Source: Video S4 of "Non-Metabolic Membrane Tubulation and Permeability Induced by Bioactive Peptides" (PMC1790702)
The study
The authors compare how six basic peptides, differing in size, charge and amphipathicity, act on model lipid membranes and on cultured cells.

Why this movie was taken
It is one of the recordings of giant unilamellar vesicles (GUVs) exposed to a peptide, here RW16 (16 residues, arginine and tryptophan only, net charge 10, an amphipathic helix when membrane-bound). There are no cells: the GUVs are egg-yolk phosphatidylcholine/phosphatidylglycerol (9/1), made by electroformation on platinum electrodes in low-salt HEPES buffer, with no added energy source. In the general protocol, 2.5 µl of 50 µM peptide is added near the electrodes in 2 ml of buffer at 25°C, and GUVs are 10 to 100 µm across. Single panel, greyscale transmitted light (phase contrast is stated for a related figure, not for this movie); no fluorescent marker. The bright area at the right is not labelled. There are 113 frames; frame interval, time since peptide addition and scale are not given, and no clock or scale bar is visible in the first and last frames.

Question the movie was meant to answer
Does the shape or organisation of the vesicle membrane change in the presence of RW16, and if so how and where?

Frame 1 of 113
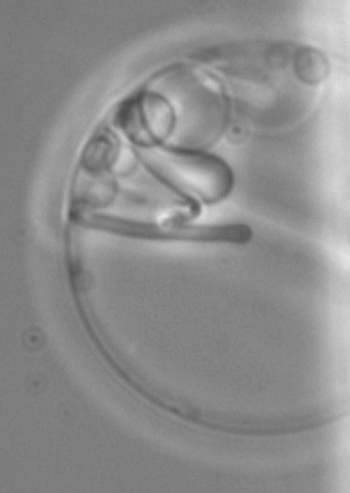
The system is a giant unilamellar vesicle: a closed bilayer of zwitterionic phosphatidylcholine with about 10% anionic phosphatidylglycerol, enclosing buffer. With no proteins, cytoskeleton or energy source, its shape depends on membrane area, enclosed volume, tension, bending stiffness and any area mismatch between leaflets. RW16 should be drawn to the anionic lipid by its arginines, while its tryptophans settle at the lipid interface. The experiment asks whether such binding is enough to bend or reorganise the bilayer.

The membrane is already far from a simple sphere. Its lower contour is smooth and round, with only a few small attached bodies, whereas the upper left side carries a crowd of round vesicles, some overlapping or nested. A thick tubule is rooted at the outer membrane and reaches into the lumen, ending in a rounded, apparently closed tip. Above it, a pear-shaped compartment narrows toward the crowded wall, and a thin, curled membrane lies between the two. These shapes suggest that excess membrane is stored as inward folds, although objects above or below the lumen could project onto it.

RW16 may have produced these structures before recording began, but electroformation can also leave nested vesicles and tubes, so this frame alone cannot assign the cause.

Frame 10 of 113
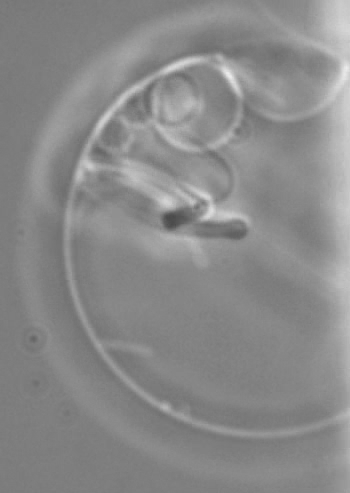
The vesicle keeps its overall form over this interval, and most of the apparent change is a shift of focal plane: the outer bilayer flips from dark to bright all round at once, while its contour stays nearly the same size. This new plane shows that the stored membrane extends through depth. Several elongated folds run from the upper left wall into the lumen. On the otherwise smooth lower left wall, a small spot attached to the bilayer from the start gives way over the last three frames to a short inward tubule, about a quarter of the vesicle radius long. It may be growing there, but the refocus comes at the same moment, so this interval cannot separate birth from tilt into view.

The curled membrane noted earlier is probably the hooked end of another elongated fold, now seen with a blunt, dark tip.

Before the focus shift, the long tubule tilts slowly as its root moves up the wall and its tip hardly moves. Small bodies on the lower wall drift round the vesicle in the same sense but less far, so slow turning of the whole vesicle explains part of this. A fluid bilayer would also let an attachment slide, driven by thermal motion or flow. The repeated inward tubules fit excess membrane area or an inward-favouring leaflet imbalance, but RW16's role remains unproven.

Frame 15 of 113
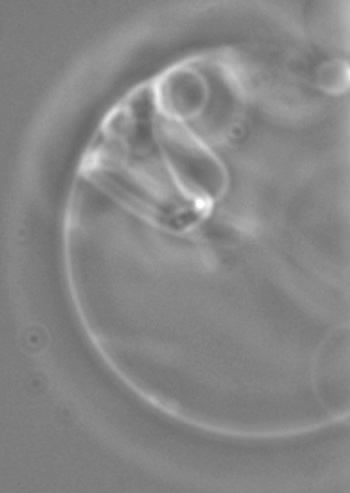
The lower-left tubule is growing into the lumen. From the start of the interval until just before the last refocus its visible length increases by about a third, from roughly 0.28 to 0.36 of the vesicle radius, while its root stays on the outer bilayer and the focal plane hardly changes. Its tip advances at every step, which fits bilayer being drawn into an inward tube better than tilt. I could not tell growth from refocusing when it first appeared.

At the upper folds, a second, bright tip emerges beyond the dark tubule's end and moves farther out while the dark end draws slightly back. A second tubule advancing past the first would do this, although two overlapping tubes sliding apart by thermal motion or flow remains possible.

The remodelling in the last two frames is mostly a new focal plane: the large round inner vesicle, the wall tubule and the neighbouring vesicle blur together, while the outer contour stays nearly the same size. The pear-shaped compartment becomes sharp again, so it probably persisted out of focus, and it meets a broad elongated fold at a bright point, which could be adhesion, a shared neck or simply overlap. Growth needs spare area and an inward-favouring curvature; RW16's contribution is still unresolved.

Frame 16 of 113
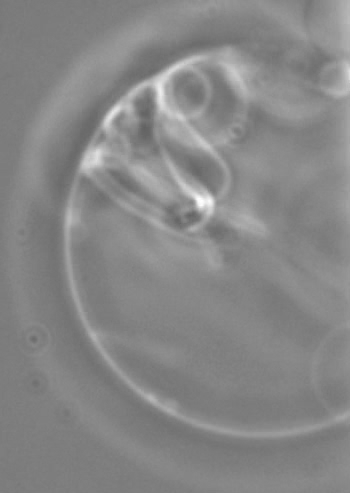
The vesicle holds its architecture over this single step. The outer bilayer stays smooth and nearly the same size, so there is no sign here of rupture or large-scale uptake of membrane into new folds.

The pear-shaped compartment and the broad fold beside it still meet at the same place, while both lean very slightly and the bright spot between them becomes less compact. Their staying together is compatible with adhesion or a shared neck, but one step cannot exclude overlap in projection. If they do touch, RW16 could help by bridging anionic lipids on facing bilayers, though that is a guess.

The small round vesicle near the upper wall shifts slightly toward the lumen, as a loosely held vesicle would in thermal motion or flow. Deeper tubule ends look a little more distinct, which a small focus change explains best. The growing tubule at the lower left wall lies out of focus here, so this step does not show whether it is still taking up membrane.

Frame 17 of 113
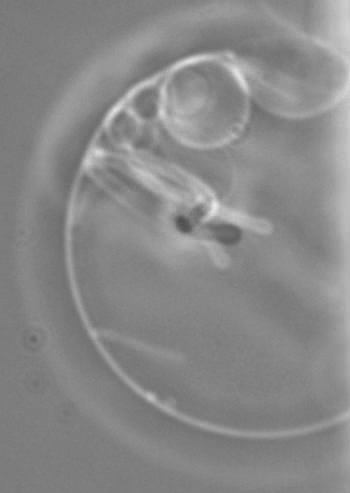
The focus moves to another depth and shows that the lower-left tubule has kept growing. It is sharp again for the first time since the refocus two steps ago and now reaches almost half the vesicle radius into the lumen, about a quarter longer than when it was last sharp, with its root still on the outer bilayer. Most of that gain must have come while it was blurred, because in this single step its tip moves little.

The large round inner vesicle and the neighbouring vesicle return while the pear-shaped compartment fades to a faint arc, which is focal; the outer contour is unchanged.

This plane separates the pear from the folds: the bright point stays sharp at the broad fold's end while the pear blurs. It therefore belongs mainly to that fold, which weakens my earlier suggestion of adhesion or a shared neck with the pear.

Several slender, blunt-ended tubules now stand out, many converging on one patch of the upper left wall. If their lumens open there, they would hold outside buffer and store bilayer area as inward tubes. RW16 could favour this by neutralising anionic lipids and tightening the outer leaflet, but that is a guess, since simple insertion there would favour outward bending.

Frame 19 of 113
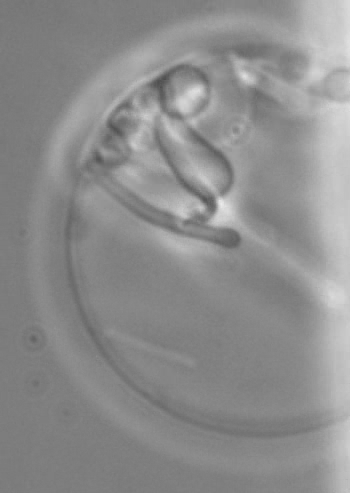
The lower-left tubule continues to push into the lumen, from just under half to about 0.55 of the vesicle radius in two steps, its tip moving steadily while its pale body stays visible through the refocus. That pace matches its earlier growth, so tilt or refocusing is an unlikely explanation.

Elsewhere the membrane keeps its shape and the focus passes to another depth. The outer bilayer flips from bright to dark without a clear change in size, while the large inner vesicle fades and the pear-shaped compartment returns. Both are visible midway, overlapping, so the pear did not form from the vesicle.

The long tubule is now traceable from the upper left wall to its rounded tip. Only its end was sharp before, so it slopes through depth rather than having grown.

The pear's pointed end now appears to run into the hooked membrane beside the tubule. That revives the possible link I weakened at the last note, and makes the hook more likely the pear's tail than the end of a separate fold. A wide compartment tapering into a narrow tube is a shape a fluid bilayer can hold when area exceeds volume. Whether the tail touches the tubule is unclear, and RW16's part remains unproven.

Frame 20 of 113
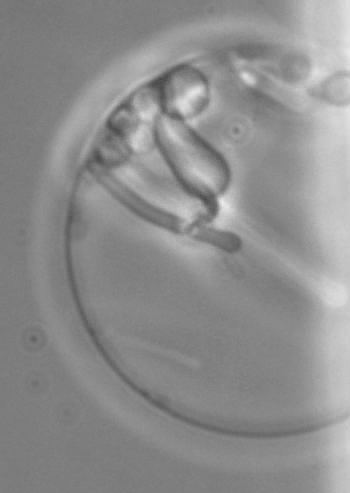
The membrane network keeps its layout, with a slight sway and a small focus change toward the plane where the outer bilayer is sharpest. The pear-shaped compartment leans a little toward the wall and its shoulder looks slimmer, while its tapered tail now traces a clearer curl down to the long tubule. This strengthens the reading that the hook is the pear's own narrow tail.

Where the tail meets the tubule, the tubule's dark outline is now broken by a bright gap. The rounded end beyond it stays put and in line with the rest, so the tail most likely crosses over or wraps the tubule and masks it optically. A local constriction is possible, but fission is not shown. Contact there could be peptide-bridged adhesion, which is a guess.

The lower-left tubule's tip moves a few percent farther into the lumen. One step this small could be drift, but it continues the steady advance of the preceding frames, so slow growth is the more likely reading.

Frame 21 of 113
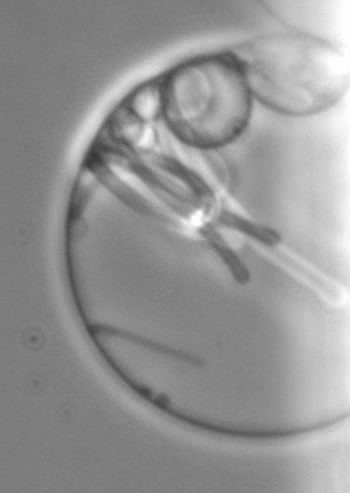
The lower-left tubule has gained a little more length, and this plane makes its root plain: it rises from the outer bilayer and reaches about 0.6 of the vesicle radius into the lumen. Its tip again lies slightly ahead of where it was, at the pace of the preceding steps, so it is a wall-anchored inward tube that is still growing. If its base opens outward, it holds outside buffer and stores bilayer area. Its gentle curve suggests a flexible tube, which low tension or inward-favouring curvature could stabilise; whether RW16 supplies either is unproven.

The rest of the change is mainly focal. The plane returns to the large inner vesicle, which again shows smaller vesicles nested inside it; the outer contour keeps its size, the pear-shaped compartment fades to a faint arc, and the long tubule's rounded end blurs. Two blunt tubules beneath the pear darken at the same moment, so their farther reach could be partly focal.

The bright point now lies where the pear's curled tail met the long tubule, so it may be that crossing out of focus, which weakens my assignment of it to the broad fold's end. This favours an optical gap over fission, without excluding adhesion.

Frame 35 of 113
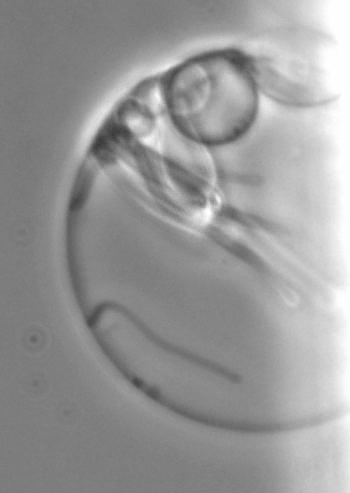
The membrane now shows its clearest inward tubule growth. The lower-left tubule lengthens to roughly one and a half times its visible path at the start of the interval, from about 0.6 to 0.9 of the vesicle radius, in a nearly constant plane after the initial refocus. Its root stays on the outer bilayer while its tip advances into the lumen. It is nearly straight at first; then the tip slows and the tube arches near the root, as if membrane were fed in at the base faster than the tip could move through the fluid. That buckling is an inference, and flow or thermal bending could also contribute.

Growth is not confined to this site. A second tubule emerges beside the pear-shaped compartment in the last frames, its tip advancing at each step, and the lower tubule beneath the pear reaches steadily farther throughout. Tilt into focus could exaggerate both.

Growth needs spare bilayer area, perhaps drawn from the outer membrane or other folds, and a preference for inward curvature. RW16 neutralising and condensing the outer leaflet could provide that preference, but this movie has no peptide-free comparison.

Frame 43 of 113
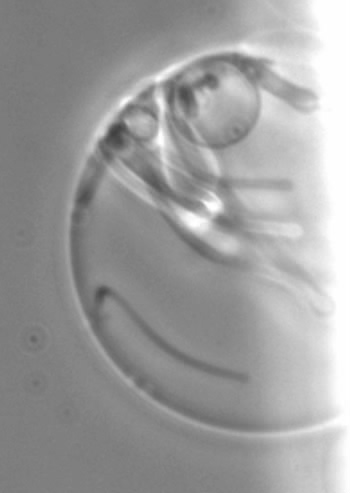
The vesicle keeps feeding bilayer into inward tubes at more than one site. The tubule beside the pear-shaped compartment lengthens steadily, its blunt tip moving farther into the lumen both before and after a refocus, which makes tilt into view an unlikely explanation. The tubule below it turns pale with the refocus and then barely advances.

At the lower left, the tubule's tip nearly stalls while the bend near its root rises and sharpens toward a hairpin. Its visible path grows by roughly a tenth, to about one vesicle radius. The extra length therefore gathers near the base, which supports membrane entering there and buckling against drag on the long tube, although flow could also bend it. The long central tubule bows more and ends farther out, but the refocus and an overlapping tube make its lengthening uncertain.

Growth at separate sites suggests a membrane-wide driver, such as spare area with inward-favouring curvature, rather than one local defect. RW16 bound over the outer leaflet could provide this, but that remains a guess.

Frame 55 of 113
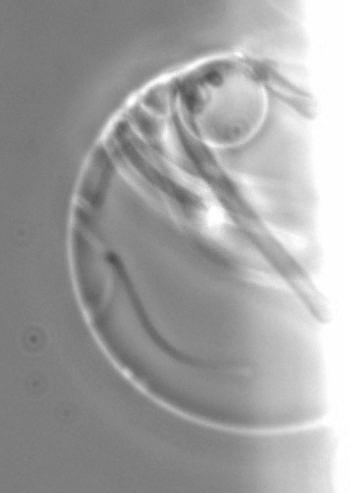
The inward tubes keep rearranging, and the lower-left tubule still appears to gain length near its base. Its bend climbs beside the wall and swings into the lumen while its tip stays almost in place, so the long limb deepens into a broad arc. This fits membrane entering at the root and pushing the bend against fluid drag, although flow or rotation could contribute. As the focus shifts late in the interval, the bend seems to end in a dark spot, with a faint arc and a faint strand between it and the wall. These may be its base limb, so detachment is not shown.

The tubule beside the pear-shaped compartment advances modestly before blurring, while the pale one below it does not.

A thick, nearly straight tubule is now traceable from the wall beside the large inner vesicle to a rounded tip already visible earlier. That far tip was probably its own, so my suggested lengthening of the central tubule was likely wrong. RW16 as the driver remains a guess.

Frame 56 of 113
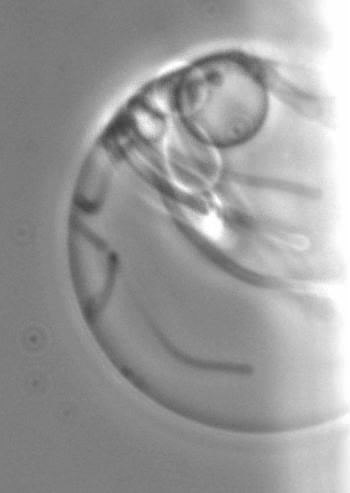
The inward tubes most likely did not remodel in this single step. The focus moved to another depth, which flips the outer bilayer from bright to dark at unchanged size. The thick straight tubule drops out of view while the pear-shaped compartment and the bowed central tubule return, too fast for retraction and regrowth.

The new plane helps with the lower-left tubule. The faint arc seen before is now a sharp limb running from the lower wall up to the dark spot, where the long limb fades out of focus before its tip reappears in the same place. This supports a hairpin sloping through depth and still rooted in the outer membrane, so detachment looks less likely, although the join at the spot is not fully traceable. The second strand, from higher on the wall to the same spot, is probably another short tube touching or crossing the bend.

If the base is open, bilayer could still flow into this tube. Peptide-bridged contact at the spot is only a guess.

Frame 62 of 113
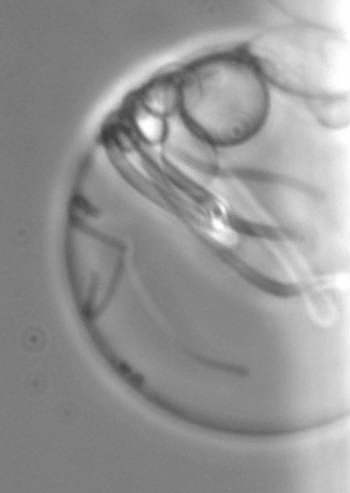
The vesicle is starting another inward tube at the lower-left root. A short stub stands out beside the older tubule's base and roughly doubles in length over several frames in which its neighbours stay similarly sharp, so growth is likely, although tilt could add to it. It points along the older tubule's near limb toward the bend.

The older tubule keeps pushing its bend into the lumen while its tip stays almost in place, which fits continued membrane feeding near the base, although flow or rotation could contribute. The bend moves gradually away from the wall, and the long limb is now faintly traceable from it to the tip. That continuity makes detachment still less likely.

The strand from higher on the wall lengthens and straightens as the bend advances, its end staying with it. This could be real contact, perhaps adhesion or a junction, or a second tubule growing past the bend in projection; one view cannot separate these.

Elsewhere the change is mainly focal: the pear-shaped compartment fades, and the thick straight tubule returns with its rounded tip, so it had not retracted. Peptide-bridged contact at the bend remains a guess.

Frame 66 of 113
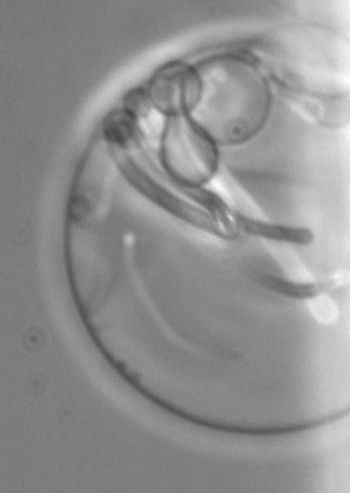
The membrane probably kept its architecture here, because a gradual focus shift explains most of the change. The pear-shaped compartment sharpens while the wall strands at lower left fade, and the outer contour keeps its size. The lower-left tubule's bend hardly moves and its tip dims, so this interval gives no support for further feeding at the base. The bend turns into a bright spot as its wall limbs blur, which says nothing about detachment.

The pear now shows a smoothly rounded, apparently closed lower end lying across the neighbouring fold, and a narrow neck running up toward the crowded wall, overlapping the small round vesicle. This weakens my reading of the hook as the pear's tail; the hook more likely belongs to the fold beneath. A bulb on a neck is a shape a fluid bilayer can adopt when area exceeds volume, and an open neck would let lipid exchange with the outer membrane. Whether it is open, and whether RW16 stabilises it, remains unknown.

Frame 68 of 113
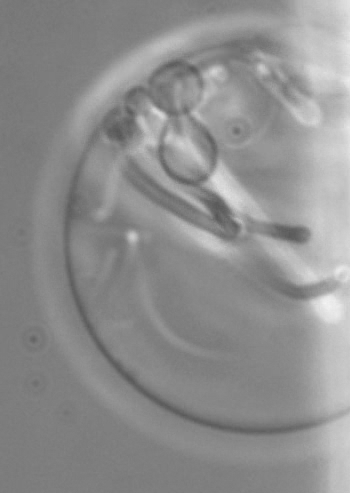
The membrane most likely kept its main architecture over these two steps. The focus shifted, mainly in the first, so the large inner vesicle fades and the small bodies on the lower wall disappear while the outer contour stays nearly the same size.

The pear-shaped compartment now appears as an oval with a short taper meeting the small round vesicle. Its lower end stays put and a faint strip still crosses that vesicle, so the neck probably slopes out of the plane. Relaxation of the neck, with membrane flowing into the bulb, would also round it, but fission is not shown.

The lower-left tubule's bright bend drifts slightly into the lumen, and its long limb bows a little more as the tip dims. That continues the earlier trend, but it is too small to separate base feeding from flow or tilt. The stub from its root now ends in a bright tip close to the bend. Below that root, a faint short strip appears inside the lower wall; no strip was visible there when that region was last sharp, so it may be a new inward tubule seen out of focus.

Blunt-ended tubules near the upper left wall and beside the neighbouring vesicle sharpen; they were probably already present. Nothing here adds evidence for RW16's role.

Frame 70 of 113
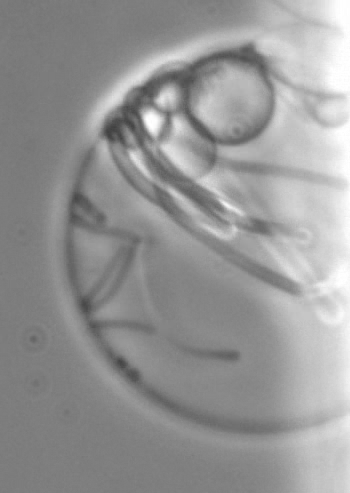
The vesicle has put out a new inward tubule from the lower left wall, just below the older tubule's root. It rises from its own attachment on the outer bilayer and already reaches about 0.3 of the vesicle radius into the lumen. No tubule was visible there when this region was last sharp, eight frames earlier, so it most likely formed in between, although tilt into focus could exaggerate its length.

Two strands now join the older root to its bend, bowing apart between shared ends. The outer one is the older tubule's near limb; the inner one is most likely the former stub, which has lengthened along it as a separate tube. The strand from higher on the wall now pokes slightly beyond the bend, so it too has probably extended.

The older tubule's tip reappears in place, and its long limb can still be followed to the bend, consistent with one sloping tube.

The rest is focal. The plane of the large inner vesicle returns, and midway the pear-shaped compartment again has a broad neck running up behind or through the small round vesicle, so its rounding at the last note was focal. Neither relaxation of the neck nor fission needs invoking.

Several tubules from one stretch of wall would suggest a locally favoured site for invagination; whether RW16 creates it is unknown.

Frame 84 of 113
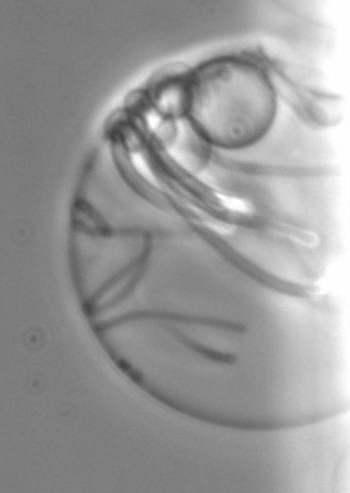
The vesicle is feeding more bilayer into the new lower-left tubule. It reaches nearly two and a half times its earlier visible length, from about 0.3 to almost 0.8 of the vesicle radius, its blunt tip advancing throughout, with a short spurt a few frames before the end. Much of this advance occurs while neighbouring structures stay similarly focused, so growth is convincing, although a small refocus may exaggerate the spurt. The tubule arches near its root, as a flexible tube would if membrane entered at the base against drag on its length. The older tubule's tip beside it barely moves, so bulk flow alone is unlikely. Such narrow tubes need little area, which could explain why the outer contour hardly changes.

The strand from higher on the wall also advances, its blunt end moving farther beyond the old tubule's bend until it fades against the long tubules. It therefore does not end at the bend, and a junction there becomes unlikely; crossing or side-to-side adhesion remains possible.

Growth from neighbouring roots suggests a favoured stretch of wall within a membrane-wide inward tendency. RW16 is a plausible but unproven driver.

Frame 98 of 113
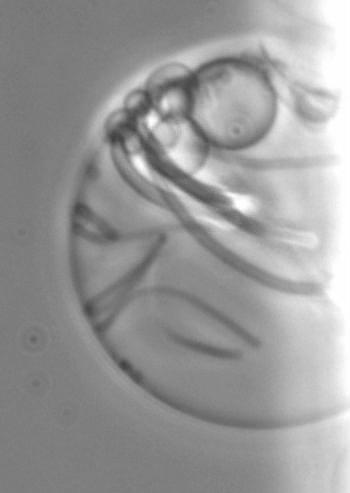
The newer lower-left tubule keeps taking up bilayer, now mostly as a taller arch. Its root stays on the outer membrane while its tip advances modestly, and the stretch between climbs steadily into a high bow, making the visible path roughly a third longer, to about one vesicle radius. The large inner vesicle stays in focus, so refocusing is an unlikely cause. The first tubule bowed in the same way, which strengthens the idea that membrane enters at the base faster than drag lets the tip move. By contrast, the long upper tubules sway and partly return, as passive flexing would.

The older tubule's bend moves farther inward, and the two strands below it, its own limb and the tube that grew alongside, close from an open loop into a narrow, straighter pair. Rotation toward edge-on or side-to-side adhesion could explain that. The bend also appears to part from the higher wall strand, so my suggested contact there was probably a crossing or a weak, reversible adhesion. RW16 remains a plausible driver, untested here.

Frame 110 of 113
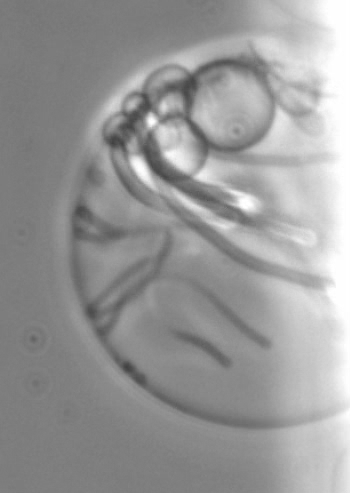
The newer lower-left tubule is still pushing slowly into the lumen. Its tip creeps forward, mainly in the second half of the interval, while its arch swings higher. This fits continued feeding of bilayer, but the near-root stretch fades and now lies behind or beside the older strands, so its full length, and hence growth, cannot be measured here.

The older tubule mainly flexes: its end humps, then partly straightens, with its tip drawn slightly back, as expected of a soft tube in thermal motion or flow. The two strands below its bend, which had closed into a narrow pair, bow apart again. That argues against the stable side-to-side adhesion I allowed last time and favours rotation or flexing. The bend and higher wall strand again meet in projection, so their contact remains unsettled.

The long central tubule also straightens without clear growth. The outer contour barely changes, so these rearrangements need little membrane; RW16's role remains plausible but untested.

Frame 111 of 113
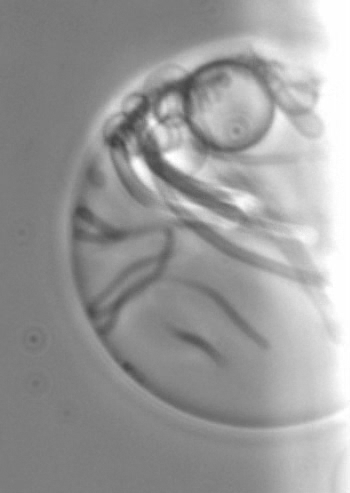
The membrane most likely kept its architecture in this single step, while the focus moved to another depth. The round vesicle tucked beneath the large inner vesicle fades, but the large one stays sharp and shows more of the folded membrane inside or overlapping it. The outer contour keeps its size, so nothing suggests rupture or fusion.

A faint, broad tubule now crosses the far end of the long central tubule and curves down into the lumen. It appears at nearly full length at once, so it was probably already there out of focus. The vesicle therefore stores more bilayer in tubes than any one plane reveals.

At the lower left, the newer tubule's tip stays in place while its shaft takes a gentle S-curve, and the two older strands bow slightly more. Passive flexing or tilt explains both without new membrane feeding. The older tubule's tip only blurs, which does not show retraction. Nothing here tests RW16's role.

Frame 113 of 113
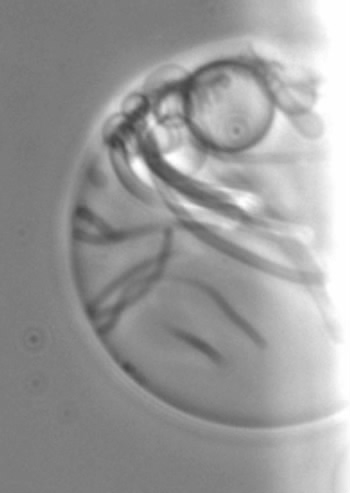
The vesicle ends the movie with its architecture intact, and its inward tubes only flex over these last two steps. The newer lower-left tubule's tip stays almost in place, so no further feeding of bilayer is evident, and the older tubule's end straightens, as a soft tube would in thermal motion or flow.

The lower of the two strands near the root now splits along part of its length. The extra line is probably the newer tubule's near-root stretch, which had been lying over or behind the older strand, although two walls of one wider tube remain possible. Their easy separation argues against firm adhesion there.

Across the movie, the clearest remodelling is slow inward tubulation: the first lower-left tubule grew from soon after the start, others extended beneath and beside the pear-shaped compartment, and a new one appeared and grew beside the first. The outer bilayer stayed unruptured and nearly constant in size. This fits spare area combined with inward-favouring curvature. RW16 could supply that curvature, but other tubes existed from the start, and electroformed phosphatidylcholine/phosphatidylglycerol vesicles can form inward tubes without peptide (PMC6081385). No peptide-free vesicle is shown.

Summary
The giant vesicle is a closed, fluid PC/PG bilayer with no cytoskeleton or energy source. Spare area, leaflet asymmetry, tension and bending stiffness therefore govern its shape. Times are frame numbers, since the interval is unknown; lengths are fractions of the vesicle radius, since there is no scale.

At frame 1 it already holds a thick wall-rooted tubule, a pear-shaped compartment and crowded round vesicles, and refocusing makes these come and go. A slender lower-left tubule is visible by frame 9 and grows steadily, from about 0.3 (frame 10) to 0.6 (21) and 0.9 (35). Tubules beneath and beside the pear also extend (up to 43). The lower-left tubule then bends into the lumen while its tip nearly stalls, which suggests membrane entering at its base (43–62). A stub lengthens from the same root (57–62), and a new tubule appears just below it (first seen at 67–70), grows to almost 0.8 (84) and arches higher (84–98). Later frames show mainly flexing.

The outer bilayer stays unruptured; its apparent radius changes by only a few percent, partly with focus. RW16, attracted to anionic PG, may favour inward curvature, but the mechanism is not visible.

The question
The movie answers the question partly. The vesicle membrane does change organisation in the presence of RW16: it forms and extends narrow tubes that point inward from the outer bilayer, at several sites rather than uniformly. The clearest evidence is the lower-left wall, by comparing frames 10, 21, 35, 62, 70 and 98, with growth most convincing at 10–13, 22–35 and 70–80. No rupture, fusion or vesicle release is shown.

It does not show that RW16 causes this. Many folds existed at frame 1, the time since addition is unknown, refocusing is frequent, and there is no peptide-free control, here or in the companion vesicle recordings I compared (R9 and penetratin). Freshly electroformed PC/PG vesicles can carry inward buds and tubes without any peptide, because their leaflets differ in PG content (PMC6081385). How the peptide bends the bilayer is also not shown.

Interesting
1. The growing tubules arch near their roots while their tips advance little (frames 29–62 and 84–98). Membrane may enter at the base faster than drag lets the tip move. I am moderately confident; flow or tilt could contribute. Photobleached bands on a labelled tube, tracked in three dimensions, would show where length is added.

2. Tubes cluster at the wall: many converge on the upper left patch, and at the lower left two share a root while a third rises just below (frames 70 and 113). Necks or local lipid or peptide enrichment could favour invagination there; simulations of another arginine-rich peptide, R9, place it preferentially in inward buds and their necks (PMC13103641). The clustering is fairly clear, its cause is not. Labelled RW16 and PG, with a membrane-impermeant dye outside to test for open necks, would help.

3. The tubes bend inward, although simple insertion of externally added peptide into the outer leaflet should favour outward bending. Penetratin, another basic peptide, increases negative curvature in fluid membranes (PMC2276244), so RW16 may do the same by binding and condensing headgroups; PG asymmetry from electroformation or volume loss could also explain it. The direction is clear, the explanation a guess. Varying PG content, osmolarity and peptide side (outside or encapsulated), with peptide-free and day-old vesicles, would separate these.

